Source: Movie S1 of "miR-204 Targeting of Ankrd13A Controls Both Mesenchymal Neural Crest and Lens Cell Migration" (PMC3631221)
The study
The authors raise or lower the microRNA miR-204 in medaka fish embryos and in cultured human cells, and test what this does to cell movement, cell shape and lens development. In embryos they film neural crest cells live.

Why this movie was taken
It is the control embryo, to be compared with separate movies of embryos in which miR-204 is knocked down by morpholino or overexpressed. The embryo carries the olTrpm1:GFP transgene (green), used to mark neural crest cells; miR-204 lies in an intron of the Trpm1 gene. Single panel. According to the matching figure, this is a dorsal view of the trunk, from stage 24 to stage 25. Each frame is a maximum projection of a Z-stack (2 µm steps over 98 µm), taken every 5 min at 27°C; the printed clock runs from 0 to 8 h over 97 frames. No scale bar; acquisition was at 0.65 µm per pixel, but it is unsure whether the movie keeps that scale. The paper does not identify the other green objects in the field.

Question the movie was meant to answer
How do the position and shape of a single GFP-marked neural crest cell behave over time in a control embryo?

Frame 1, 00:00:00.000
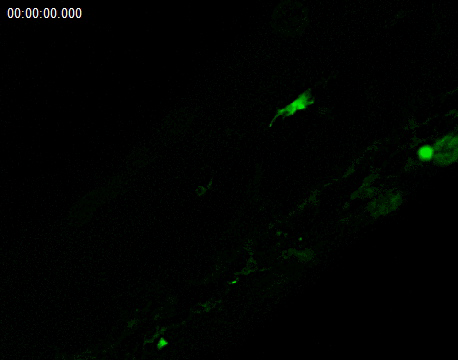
Neural crest cells arise along the dorsal neural tube, leave it by an epithelial-to-mesenchymal transition and crawl through the trunk to become pigment cells, neurons and glia. In migrating cells generally, Rac-driven actin polymerization pushes out protrusions, new adhesions to the matrix give grip, and RhoA-driven myosin contraction pulls in the rear, so shape and displacement are coupled. The Trpm1:GFP reporter marks cells in which the Trpm1 regulatory sequence is active. Trpm1 is linked to the melanophore lineage, so this cell may be pigment-biased, and because miR-204 lies within a Trpm1 intron, it probably makes miR-204 too. This control embryo shows how such a cell behaves with miR-204 unaltered, the baseline for knockdown and overexpression.

At the start, one strongly GFP-positive cell lies isolated in the trunk, already elongated and polarized, as expected of a mesenchymal cell. It has a broad, ragged end and tapers at the other into a thin process roughly parallel to the band of weaker signal along the trunk. One frame cannot show whether that process is an exploring protrusion or a trailing tail. The bright sphere beside a larger, dimmer body, the small compact spots and the faint patches are unidentified; some may be rounded or weakly expressing cells, others autofluorescence.

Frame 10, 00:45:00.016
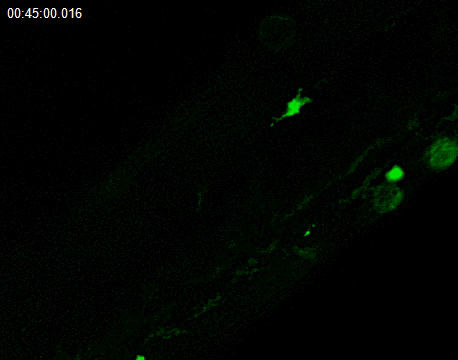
The marked neural crest cell remodels its edge while its body stays almost in place, so protrusive activity is not yet producing net migration. Its thin process shortens within the first 10 minutes, stays short until about 30, then extends again along nearly the same line by 45. That reversal fits an exploratory protrusion better than a simple trailing tail, but without displacement front and rear cannot be assigned. At the opposite end, the broad ragged margin resolves into two narrow processes and the body becomes more compact and star-shaped. Probably Rac-driven actin extends these arms and actomyosin withdraws them, with adhesions on several sides balancing the pull.

The bright sphere leaves the larger dim body and reaches the next one, becoming less round, while a compact spot travels much farther the opposite way along the trunk. Opposite directions rule out embryo drift as the sole cause; these are probably motile cells, perhaps crest or leukocytes.

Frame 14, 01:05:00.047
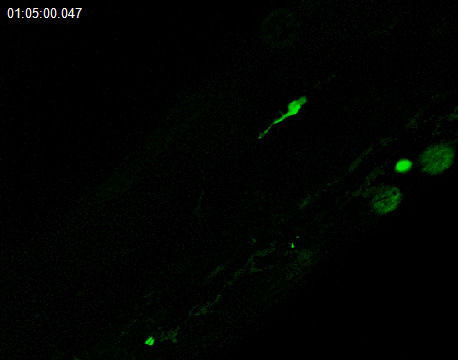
The neural crest cell shifts from a star shape to a strongly bipolar one, concentrating its outgrowth on one arm while its body still makes almost no headway. The two short processes at its broad end draw together by 50 minutes, fork again at 55, then withdraw into a blunt end. Meanwhile the thin process lengthens, most clearly between 50 and 60 minutes, branches at its tip, and by 65 keeps one main arm about twice its earlier length. Loss of the side branches suggests that Rac activity and stable adhesions are being focused on this arm, with RhoA-myosin contraction probably clearing the rest. Outgrowth over a stationary body strengthens the view that this is an exploratory protrusion, but one that has yet to gain enough traction, or rear release, to pull the cell forward.

The bright sphere pauses, then after 55 minutes moves off toward the other large body, while a compact, shape-changing object moves farther into view, probably a motile cell.

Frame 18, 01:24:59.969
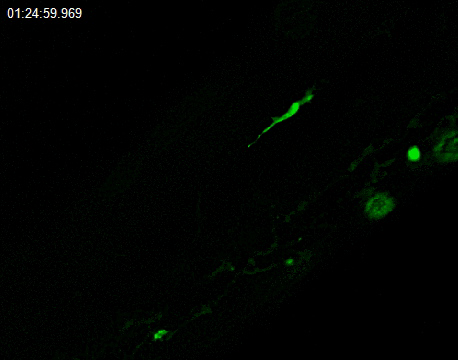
The neural crest cell stretches along one axis from both ends, a tug-of-war that lengthens it without carrying its body forward. It changes little until about 75 minutes. The thin arm then extends along its existing line and narrows to a fine tip, while the blunt end opposite pushes out a ragged process. By 85 minutes the cell spans roughly 40% more than at 65, and its body is slimmer and spindle-shaped. Actin polymerization probably drives both arms, with adhesions resisting each other's pull and cytoplasm perhaps drawn into them. Outgrowth has therefore not stayed focused on one arm, as the last note suggested, and neither end is yet a committed front.

The compact cell farther along the trunk elongates and shifts slightly, supporting active motility. The bright sphere, however, moves together with its large neighbour without closing the gap, so it may be carried passively rather than crawling, contrary to my earlier reading.

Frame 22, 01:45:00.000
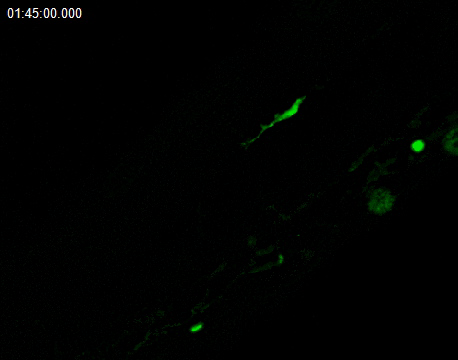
The neural crest cell pulls in its blunt end while holding and re-extending its thin arm, the first sign of front-rear asymmetry in its protrusions. The thin arm briefly shortens around 95 minutes, recovers by 100, and by 105 reaches slightly beyond its earlier limit with a small fork at the tip. The opposite process persists until 95 minutes, then withdraws abruptly by 100, leaving the body thicker and tapered at that end. Probably an adhesion there let go and RhoA-myosin contraction drew the process in, while Rac-driven actin rebuilt the arm. The two ends have moved the same way, but the thickest part of the body has shifted barely, so this could be a first step in migration or another reversible cycle.

The compact cell farther along the trunk travels steadily, changing from an irregular to a rod-like shape. Its faster displacement shows that the crest cell's near-stationary behaviour is not shared by every labelled object; a leukocyte is one possibility, but its identity remains open.

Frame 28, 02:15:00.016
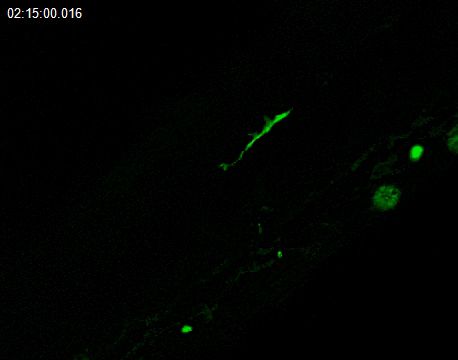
The neural crest cell is now migrating: both ends and the body between them advance in the direction of the thin arm, which settles it as the leading process for now. The rear tip pulls in gradually throughout, while the front holds until about 120 minutes and then extends, ending in a small, spread, forked foot at 135. The body shifts by roughly a quarter of the cell's length. The nearest large body shifts slightly the opposite way, so embryo drift cannot explain it. Front gain exceeds rear retraction, lengthening the cell about 15%. Probably Rac-driven actin and new adhesions now give the arm traction, while RhoA-myosin frees the tail. A flank lobe swells from 110 minutes and is gone by 130; new side projections appear at 135, so lateral protrusion continues without redirecting the cell.

The compact cell travels on until about 115 minutes, then rounds up and turns back along the trunk, so its earlier travel had no fixed heading. The bright sphere elongates and moves independently of its neighbour between 130 and 135 minutes, weakening my passive-carriage reading.

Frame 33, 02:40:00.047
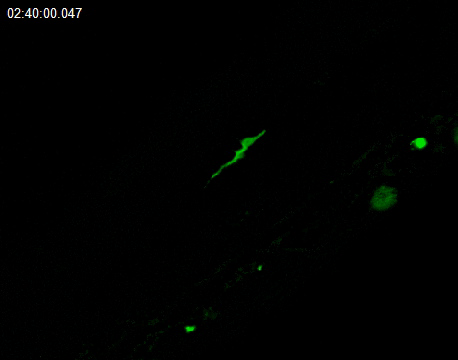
The neural crest cell keeps migrating in its established direction, now driven more by tail retraction than by front extension: the rear moves farther than the leading tip, shortening the cell by roughly a tenth while its body advances about a third of a cell length. By 140 minutes the side projections are gone and the forked foot has thinned, leaving a smooth spindle. Both ends then advance by 145, slow until 155 and move again by 160. Probably adhesions hold the tail until RhoA-myosin contraction frees it, while actin polymerization renews the front. By 160 the body is kinked and swollen toward its rear, perhaps as contraction bunches the cytoplasm. The large body nearby and the faint trunk band both stay almost still, arguing against tissue drift.

One small spot travels the same way as the crest cell; because the band does not move with it, this is probably its own movement rather than a flow of the tissue. The compact cell changes shape and swings forward and back with little headway, indicating that shape change alone does not produce displacement.

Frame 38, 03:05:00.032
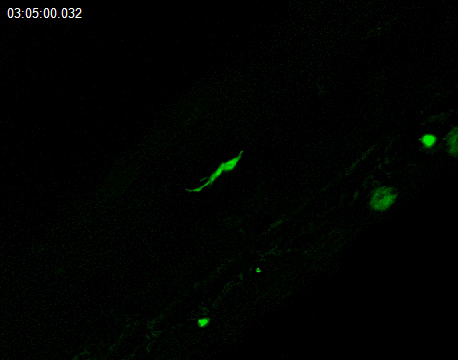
The neural crest cell keeps migrating, with tail retraction leading and front extension following. Its rear changes little until 165 minutes, then by 170 pulls in abruptly to a blunt end as the kinked, swollen body straightens and its thickest part moves toward mid-cell. The leading tip hardly advances until 175. This sequence suggests that a rear adhesion released and RhoA-myosin tension pushed the body and cytoplasm forward, though adhesion and contraction are inferred.

Between 175 and 185 the front extends again, now bending away from the trunk band, with a short side branch behind its tip. Rac-driven actin is probably testing a new heading, but the body has not yet turned. Overall the rear gains about twice as much as the front, so the cell shortens by some 15%. Brief common drift reverses by 185 and cannot explain this.

The compact cell advances the opposite way mainly while elongating, then rounds up and slows. The bright sphere closes on its neighbour from about 175, favouring independent motion over passive carriage.

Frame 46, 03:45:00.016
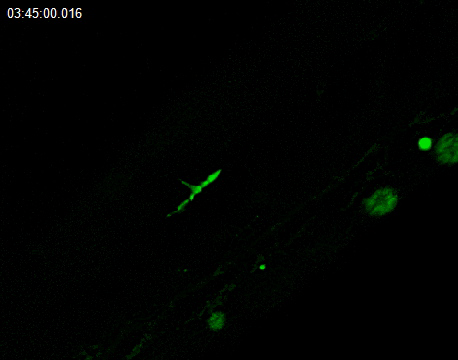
The neural crest cell abandons its trial turn and keeps migrating on its original line, parallel to the trunk band, this time with the front moving first. By 190 minutes the bent tip is gone and the arm points straight along the body axis, then extends steadily to 220. The rear holds until about 200, yields slightly, and retracts fastest between 210 and 220. Probably new front adhesions build tension until RhoA-myosin frees the tail. Both ends gain about 40% of a cell length, so length hardly changes; neighbouring bodies drift the same way, but far less.

From 210 a lobe swells on the flank facing away from the band, sharpening by 225 into a thin branch while the main tip stalls. Rac activity is perhaps now split between two candidate fronts, but the body has not turned.

One compact object near the band broadens, dims and rounds up from 190, coming to resemble the large dim bodies; it may be the same kind of cell in a different state.

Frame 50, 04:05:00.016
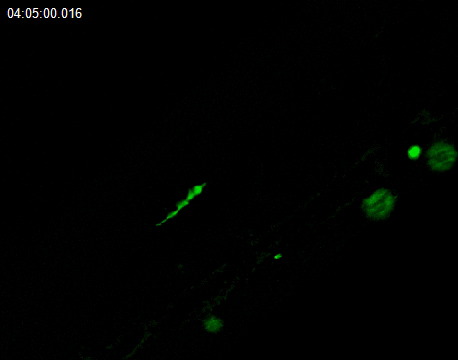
The neural crest cell resolves its split front in favour of the original axis and keeps migrating parallel to the trunk band. The flank branch is gone within five minutes, leaving one smooth, spindle-like cell, so like the earlier bend it was a probe rather than a turn. Probably Rac activity and adhesions fail to stabilize there while the main arm keeps its grip.

Between 230 and 240 minutes, most of the tip's apparent back-and-forth is shared by neighbouring bodies and so is tissue drift. The clearest advance of both ends comes between 240 and 245. Overall the rear gains more than the front, about a quarter of a cell length, shortening the cell by nearly a tenth. The swollen rear region moves forward, trailing a short tail, and the body becomes beaded, perhaps as contraction shifts cytoplasm through narrow spaces.

The small bright object travels the opposite way along the band. The bright sphere stays against its neighbour until about 235, elongates at 240 with a point still facing it, and draws away by 245 as a gap opens between them, so being carried along does not fully account for its movement.

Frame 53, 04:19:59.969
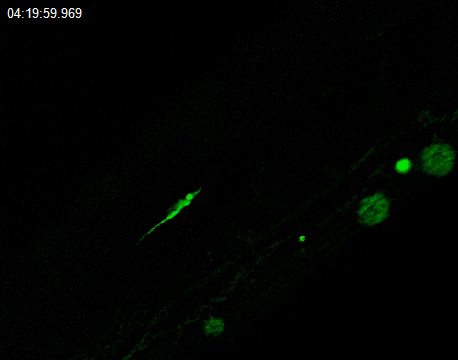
The neural crest cell switches to front-led stretching: its leading arm extends along the established axis while the tail stays anchored, lengthening the cell by about 30% in 15 minutes. The tip advances roughly 40% of the starting cell length, mainly before 250 and after 255 minutes, and tapers to a very fine process. The rear tip creeps in by only about a tenth of a cell length, so it yields slightly rather than letting go. Between them, the beads merge into a thicker mid-body and the rear swelling moves forward, drawing out a longer thin tail. Probably actin polymerization drives the arm while front adhesions and contraction pull cytoplasm toward it. This recreates the stretched state that preceded earlier rear retractions.

The bright sphere keeps moving away from its almost stationary neighbour until 255 minutes, elongating on the way, so passive carriage by that body cannot explain this. The small bright object continues steadily the opposite way along the band.

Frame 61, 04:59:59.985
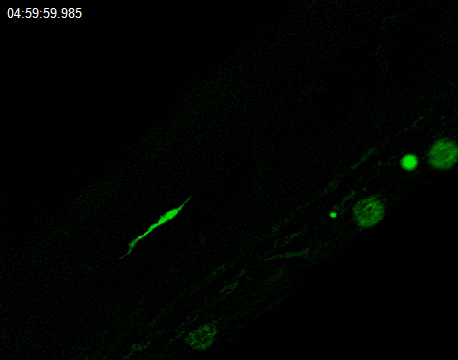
The neural crest cell pauses, then re-extends its leading arm and forks it to test two headings, while its tail yields only slowly. To about 275 minutes the arm shortens slightly and the rear bead merges into a smoother mid-body. The tip then advances, and by 295 splits into two fine branches. By 300 the branch facing away from the trunk band is gone and the other leads, leaving a slight kink. Probably Rac-driven actin builds both branches and the better-anchored one survives.

Overall the tip gains about 30% of the starting cell length and the rear about 15%, with little movement of the trunk band to explain either, so the cell lengthens by roughly 15%. The stretched state has therefore not yet triggered the abrupt rear release seen before.

The small bright object keeps moving the opposite way along the band. The body that broadened earlier enlarges further and looks mottled. The bright sphere and its neighbour close up and touch at about 285–295, then separate by 300, so their contact is transient.

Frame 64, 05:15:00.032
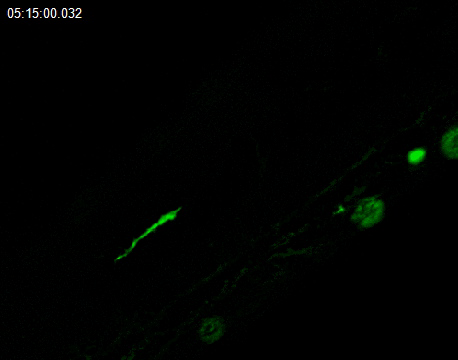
The neural crest cell now releases its tail, the step its long stretch had been leading to. Until about 305 minutes the tail stays extended and even creeps slightly backward while the body holds still. It then retracts over two successive frames, ending about 15% of the starting cell length ahead of where it began. The leading tip gains only about 5%, so the cell shortens by about a tenth. The nearest large body ends almost where it began, so drift cannot explain the tail's net retraction.

The cell's thickest region hardly advances; instead the fine tail is drawn up toward it, leaving a short, blunter rear. Probably RhoA-myosin contraction shortened the tail as its adhesions let go, but the cell body has not yet followed. The leading process also straightens its kink and keeps its heading, with no new fork.

The small bright object slows and goes from compact to lobed, then branched with short arms by 315, supporting a motile, protrusive cell. The bright sphere elongates as well, but its identity remains open.

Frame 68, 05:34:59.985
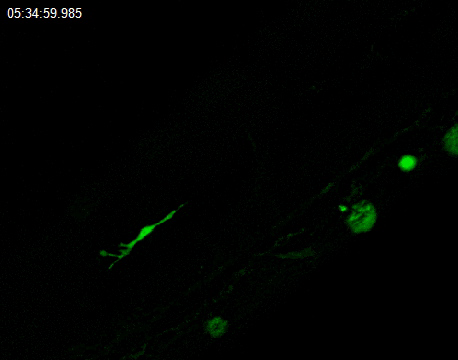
The neural crest cell body now catches up: its thickest region moves forward by nearly a third of a cell length into mid-cell, mostly by 330 minutes, leaving a slender tail. As cytoplasm leaves the rear, the tail's end creeps backward by only about 5% of a cell length while the trunk band stays put, so the rear is lagging rather than retracting again. Probably actomyosin squeezes the body forward along an arm gripped at the front.

The front meanwhile goes from a single tip to several competing protrusions. A short spike appears by 325 minutes on the flank facing away from the trunk band, becomes a cluster of small branches by 330, and by 335 one has lengthened into a knob-ended branch nearly level with the still-extending main tip. Rac activity is probably split among them. The cell is about 20% longer, with its heading undecided.

The small bright object withdraws its arms by 320 and stalls beside the large body. The bright sphere rounds up and shifts with that body, so here it may be carried passively.

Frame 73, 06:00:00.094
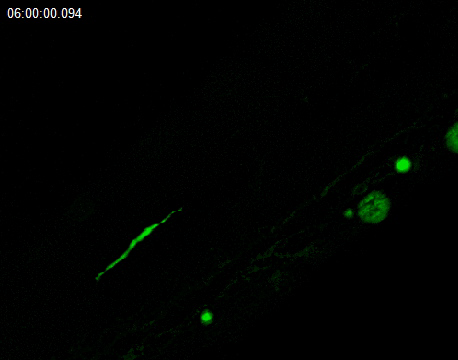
The neural crest cell settles its contest between fronts in favour of the original axis, then stretches along it from an almost stationary body. By 340 minutes the knob-ended branch has collapsed and the main tip has shortened to a small fork. Fine branches still probe until about 350, but by 355 a single thin arm remains, and it has thickened by 360. Probably Rac-driven actin outlasts contraction only where adhesions hold, and cytoplasm then fills the arm. The tip gains about 15% of the starting length and the rear about half that, so the cell lengthens slightly into a smooth spindle.

The large mottled body nearer the crest cell's front shrinks to roughly half its area and brightens. This is probably a spread cell rounding up and concentrating its GFP, so the broad, dim state can be reversible. The small object abuts or overlaps the other large body at 340–350, dimming and rounding, then separates from it by 355, so that encounter is transient.

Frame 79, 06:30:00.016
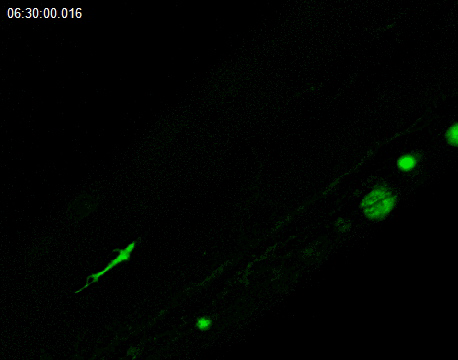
The neural crest cell converts its stretch into forward movement by pulling in its tail, its largest rear retraction so far. The rear tip retracts from the first frames, fastest at 375–380 minutes, and has nearly stopped by 390, having gained about half the starting cell length. The leading tip gains roughly a quarter, so the cell shortens by nearly 30%. The nearest large body shifts slightly the opposite way, excluding drift. Probably rear adhesions fail in succession under RhoA-myosin contraction, since this retraction is sustained rather than one abrupt snap.

The tail collapses into a thick, blunt rear with short side spikes, perhaps membrane left by the retraction, while the mid-body narrows. At the front, a fork at 365–370 resolves to one tip by 375; an open loop behind the tip at 385–390 suggests two branches that met again or overlap. The heading is unchanged.

The small object near the large body dims, broadens and moves away, probably spreading, though sinking deeper could also dim it.

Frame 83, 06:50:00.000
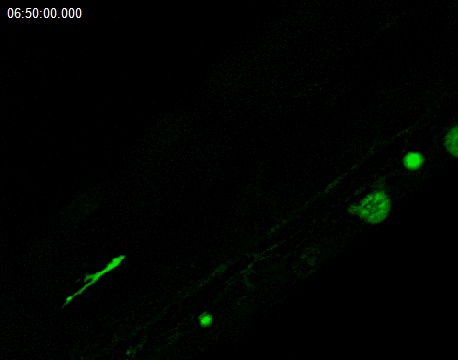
The neural crest cell keeps migrating on its old heading after briefly recoiling at the front. By 395 minutes its looped leading process collapses and the tip pulls back while the rear advances, shortening the cell by nearly a fifth. A single straight process regrows by 400. Both ends then advance, most clearly together at 405–410, gaining about a quarter of a cell length and restoring the starting length. The small rounded body nearest its front shifts slightly the opposite way, so general drift cannot explain this. Probably the loop lacked firm adhesion, while Rac-driven actin rebuilt a better-anchored arm. The rear spikes shrink, and by 410 a side branch lies behind the swollen tip without redirecting the cell.

The dim, ring-like object returns to the large body, touches it by 405 and appears as a brighter lobe by 410; contact, engulfment or overlap are possible. The body at the field's edge broadens and dims, the reverse of the earlier rounding and brightening, supporting a reversible change.

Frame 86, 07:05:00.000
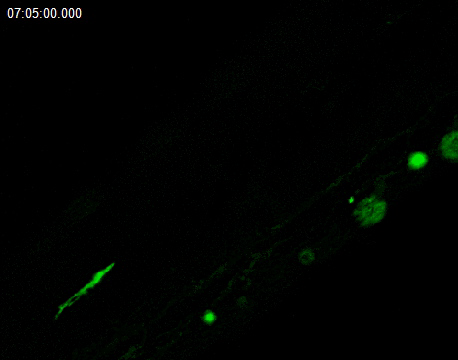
The neural crest cell keeps migrating on its old heading, and its body now moves forward inside it. Front and rear advance together, fastest by 415 minutes, and both have slowed by 425. Each end gains roughly a sixth of a cell length, leaving length unchanged, and the small rounded body near its front drifts the opposite way. The thick rear region shifts toward mid-cell, leaving a slender tail, probably as actomyosin squeezes cytoplasm forward. The front forks at 415, but the branches then lie nearly parallel as strands with narrow gaps, so two protrusions now share one heading instead of competing.

The lobe on the large body condenses into a bright knob by 420 and separates as a compact spot by 425. Release weakens lasting engulfment; a small cell detaching or a shed fragment both fit. A faint ring farther along the trunk sharpens and tightens, perhaps rounding up.

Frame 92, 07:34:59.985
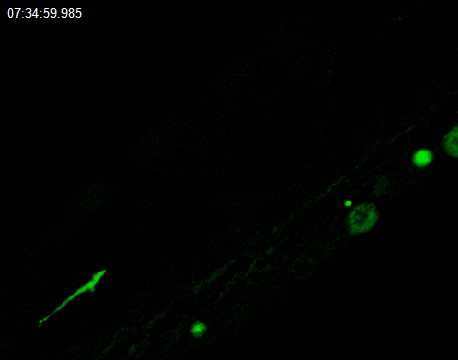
The neural crest cell runs a full stretch-and-retract cycle around a body that barely moves. The paired front strands are reduced to one smooth arm by about 440 minutes. Meanwhile the rear pushes out a thin process backward from 430, so by 445 the cell is about a third longer. The front extends to 450, but between 445 and 455 the rear process withdraws into a blunt end with short side projections, the front recoils slightly and the thick region edges forward. The rear can therefore still protrude before actomyosin, probably aided by adhesion release, pulls it in. Net gains are modest, about a quarter of the starting length at the front and half that at the rear. The small rounded body near its front moves the same way, but the trunk band stays still and the bright sphere moves slightly the other way, so the gain is probably the cell's own and not tissue movement.

The faint ring widens and fades after 440, so its tightening in my last note was transient. The large body develops a GFP-poor cleft that becomes a dark centre, perhaps a fold or vacuole. The compact spot stays separate without clear protrusions, leaving fragment and small cell both possible.

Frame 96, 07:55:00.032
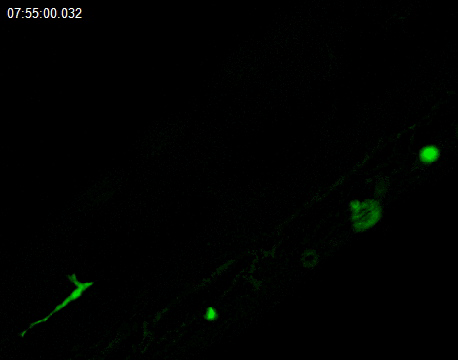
The neural crest cell resumes migration on its old heading, front first and then by drawing in its rear, before that rear starts protruding sideways. The leading tip advances most at 460 minutes, with a brief forked foot, and again at 475. The rear retracts steadily to 470, then holds. Front and rear gain about a quarter and a fifth of a cell length, so length hardly changes. Neighbouring bodies shift the opposite way, excluding shared drift.

The rear side projections smooth out by 465, but at 470 a new spike emerges there on the flank facing away from the trunk band, becoming a broad-tipped branch by 475. Its growth suggests new actin-driven protrusion rather than retraction residue, so Rac activity is probably not confined to the front.

The compact spot rejoins the large body by 465–470 and becomes a broader, dimmer lobe. This reversible contact makes a shed fragment less likely, though overlap remains possible. The faint ring tightens and brightens again, so its changes are also reversible.

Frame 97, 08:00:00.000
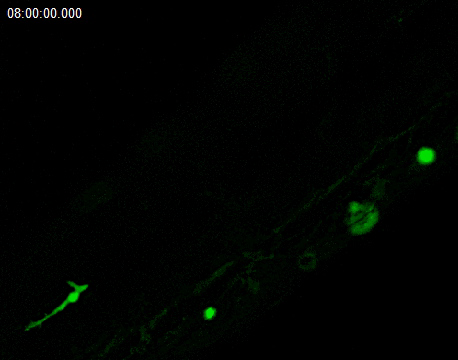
The neural crest cell ends the movie contracting from both ends rather than advancing. Its leading tip pulls back against a small forward drift shared by its neighbours, so that recoil is real, while its rear moves forward and the cell shortens by about 15%. The thickest region gathers into a compact bead near the rear, but its slight forward shift is little more than the drift. Actomyosin contraction is probably outpacing actin-driven extension, bunching cytoplasm around the body. The leading process becomes thicker and blunter with tiny side spikes, while the rear keeps both arms of its fork, so the recent side branch has outlasted the contraction without turning the cell.

Over eight hours this control cell has repeatedly changed shape yet kept one main heading, the baseline for the altered miR-204 embryos.

The large body's GFP-poor clefts sharpen and its lobe stays in contact. The faint ring loosens again, and the small rounded body becomes rounder.

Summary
Neural crest cells crawl by coupling protrusion, adhesion and contraction, and this Trpm1:GFP-positive cell does so in repeated, reversible cycles. Until about 1:45 it tests protrusions at both ends while its body barely moves. By 2:15 the thin arm has become a leading process and the body follows. From then on the front often extends over a slow or stationary body, the thick region shifts forward and the tail is pulled in. Marked tail retractions come at 2:35–2:50, 3:30–3:40, 5:05–5:15 and 6:00–6:30. Probably Rac-driven actin and adhesions hold the front while RhoA-myosin frees the rear; none of these was imaged, but in other migrating cells Rac1 activity rises before protrusions and RhoA activity before retractions (PMC8942371). Competing branches at 3:45, 4:55 and 5:35 collapse, so the heading survives. From about 7:10 the rear also protrudes, and at 8:00 the cell shortens with a forked rear. Other GFP-positive objects wander to and fro, spread or round up beside a nearly still trunk band, and remain unidentified.

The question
The movie answers this clearly for one cell. In position, the cell makes almost no net progress until about 1:45, then migrates intermittently along one nearly straight line parallel to the trunk band. Between 0:00 and 8:00 its body advances about five starting cell lengths, while the band ends almost where it began. That is about 195 µm if the movie keeps 0.65 µm per pixel, and about 30 µm per hour once it is under way. In shape, it changes from short and ragged (0:00) to a long, forked spindle (2:15), a tapered, beaded spindle (4:20), a blunt-tailed cell with a looped front (6:30) and a rear-forked cell (8:00). It stays elongated throughout and never rounds up. The movie cannot show what miR-204 contributes, nor variation among cells, and projection hides depth.

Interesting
1. Side branches and trial turns arise mostly on the flank facing away from the trunk band (3:05, 3:45, 5:30, 7:55), with only a few on the near flank (4:30). The matrix or a signal may differ across the cell, with tissue tracks still holding its heading. The bias is fairly clear here, but its cause is a guess. Test: map branch sides in many cells with matrix labels, and ablate the neighbouring tissue.

2. The rear makes new protrusions at 7:10–7:25 and from 7:50, so front-rear polarity may weaken late, before a turn or a halt. The protrusions are clear; their meaning is uncertain. Test: film longer with Rac and RhoA FRET sensors and an actin reporter.

3. Some other bodies switch between broad, dim and compact, bright states (around 3:10 and 6:00), and a small object repeatedly meets and leaves the large cleft body (contact at 5:40–5:50, 6:45–7:00 and from 7:45). Similar round, striped bodies appear in the miR-204-overexpression movie, so they are not peculiar to this embryo. They could be crest cells spreading and rounding, or leukocytes; depth changes and overlap are alternatives. Confidence is low. Test: leukocyte and membrane reporters, viewed in single Z-planes.

